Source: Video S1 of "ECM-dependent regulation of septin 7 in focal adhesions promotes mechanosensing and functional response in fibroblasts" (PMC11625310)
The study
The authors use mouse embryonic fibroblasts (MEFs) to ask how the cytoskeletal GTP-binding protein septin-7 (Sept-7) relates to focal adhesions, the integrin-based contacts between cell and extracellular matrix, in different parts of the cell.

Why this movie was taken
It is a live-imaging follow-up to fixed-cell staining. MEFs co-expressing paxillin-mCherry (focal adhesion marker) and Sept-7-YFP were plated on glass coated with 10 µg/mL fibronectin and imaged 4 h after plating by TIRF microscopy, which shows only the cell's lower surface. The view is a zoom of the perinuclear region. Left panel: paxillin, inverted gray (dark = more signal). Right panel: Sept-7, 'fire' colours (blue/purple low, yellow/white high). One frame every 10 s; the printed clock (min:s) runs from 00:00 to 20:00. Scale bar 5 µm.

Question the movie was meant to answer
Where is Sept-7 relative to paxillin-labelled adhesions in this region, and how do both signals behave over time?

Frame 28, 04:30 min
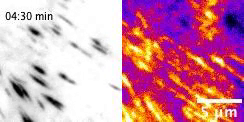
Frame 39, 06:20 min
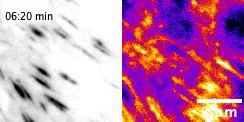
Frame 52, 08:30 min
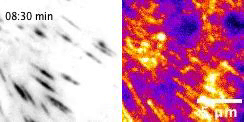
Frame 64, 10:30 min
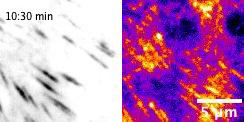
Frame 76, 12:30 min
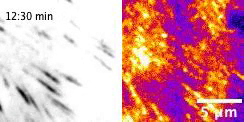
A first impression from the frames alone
Sept-7 seems to fill the ground that moving adhesions leave, and its border follows their trailing ends. Seen: early Sept-7 fibres run from the leading ends of the plaques, the direction in which the plaques later shift. From about 04:00 a dense Sept-7 territory builds behind the paired plaques. From about 13:00 to 20:00 its near border advances in the same direction as the plaques and stays close to their rear ends, while the plaques sit in a widening Sept-7-poor zone. The notes describe the cluster and the bundle but not this following border or the reversal of side. Established: some adhesions slide under actomyosin tension and mature into paxillin-poor fibrillar adhesions that organise fibronectin. Inference: septins may assemble on membrane or actin exposed when paxillin-rich contacts move on, or along paxillin-poor fibrillar contacts left in the wake. Coincident drift of both structures is the main alternative.

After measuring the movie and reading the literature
Septin does not fill adhesions' wake
In one fibroblast movie a septin-rich patch keeps pace with one sliding adhesion pair, but in six of seven regions the ground that adhesions leave gains little or no septin, while in six of seven regions the ground they enter loses it.

The test that the idea most needs came out against it: ground that adhesions leave does not gain septin in six of seven regions. The tests of cause (actin, tensin or fibronectin co-imaging, a bead reference, stopping myosin) cannot be run on this file.

Perinuclear adhesions in this fibroblast slide toward the lower right at 0.11-0.23 um/min. A Sept-7-rich patch lies behind a pair of them. Along the pair its border moves 1.27 px/min and the plaque rear 1.23, about 0.6 um apart. That much of the observation is real, and Sept-7 does change from the leading to the trailing side of the upper plaque.

It does not hold more widely. The lower partner outruns the border, 1.79 against 0.97 px/min. Early on, the border advances as fast or faster where no main plaque lies; only at 13-20 min is the advance local to the pair. Of eight plaques, three keep above-average Sept-7 behind them late, and one has its build-up in front.

At 1394 pixels vacated by plaques, Sept-7 stays flat against plaque-free pixels with the same starting value (-0.01 to -0.07 SD). The pair's own wake is flat. A related matched test recovers an artificial fill. Region F is the exception: it gains 0.45 SD, mostly on one bright Sept-7 spot, with the gain made by the time paxillin leaves.

Where plaques arrive, Sept-7 falls by about 1.1 SD against matched ground, compared with 0.2-0.3 for flipped masks, in six of seven regions; F again differs. I no longer claim that this loss precedes the plaque. In the peripheral movie, entered ground gains septin instead, so nothing here extends beyond this perinuclear field.

The best reading is that plaques carry a Sept-7-poor footprint and one of them abuts a separate patch. Why the footprint is poor is untested. The paper already shows it in fixed cells: Sept-7 and Sept-9 lie beyond the stress-fibre end with little overlap. Its 'back' is the leading end here, so the patch lies on its 'front' side. Its Fig 1F contains the patches without comment. It calls the bundles stably associated; here Sept-7 ahead of seven of eight plaques declines, a mild tension.

Limits: one cell; pixels within it are not independent; strong paxillin bleaching and approximate colour inversion; shared motion without a substrate reference.

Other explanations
1. Coincident motion or drift of patch and plaques (about 30%, and it may coexist). FOR: all plaques move one way and slow together (2.65 -> 0.5 px/min); the Sept-7 border also advances early where no main plaque is; the top-right hole shifts about 7 px; early Sept-7 texture moves about 2 px/min. AGAINST: plaque speeds differ twofold; at 13-20 min the plaque-free border nearly stops. No beads, so not excluded.
2. Sept-7 assembles in the wake or along fibrillar contacts (about 10%). FOR: the pair's late border; region F; rear Sept-7 of A, F, H. AGAINST: flat matched departures in 6 of 7 regions including the pair itself; B, C, D, E, G. No marker to test it.
3. Optical or display effects. Paxillin bleaching (mean 33 -> 10) turns some fading into 'departures', which could dilute a fill. Sept-7 is read back from a compressed colour table (median error 22 of 255), so SD units are approximate. TIRF height change could mimic exclusion; not tested.

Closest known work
PMC11625310 (opened, figures viewed): the nearest paper and the source. Same: Sept-7 and paxillin occupy separate ground, with Sept-7 at the stress-fibre end. Left as new: only the time course in one movie, loss on arrival and no refill, in 6 of 7 regions each.
PMC11077590 (passages opened): SEPT9 on ventral stress fibres associated with paxillin adhesions; no wake or sliding measurement in passages read.
PMC9462884, PMC7328166 (abstracts only, not opened): fibrillar adhesions; no septin in the text seen.
PMC11952830 (abstract only, not opened): Cdc42EP3 links septins and actin; no adhesion dynamics in the text seen.

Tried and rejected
My first version said that the loss begins about 3 min before arrival: withdrawn, since matched values do not hold it in all regions and both signals were blurred. It also said the border advance is local to the pair: narrowed to 13-20 min. Step-fit borders are unstable away from the pair; a check stopped on empty strips and was rerun as a check. Sept-7 texture shifts are noisy (a synthetic (2,1) px shift came back (2.15,1.4)). Unmatched vacated/covered comparison was replaced by matching, and pooled arrivals by regional matched ones. Mirrored masks give about 0 for vacated pixels except +0.15+-0.17 at 10 min, n=2. Seven searches found no septin/sliding-adhesion paper; Dolat 2014 was not retrieved.

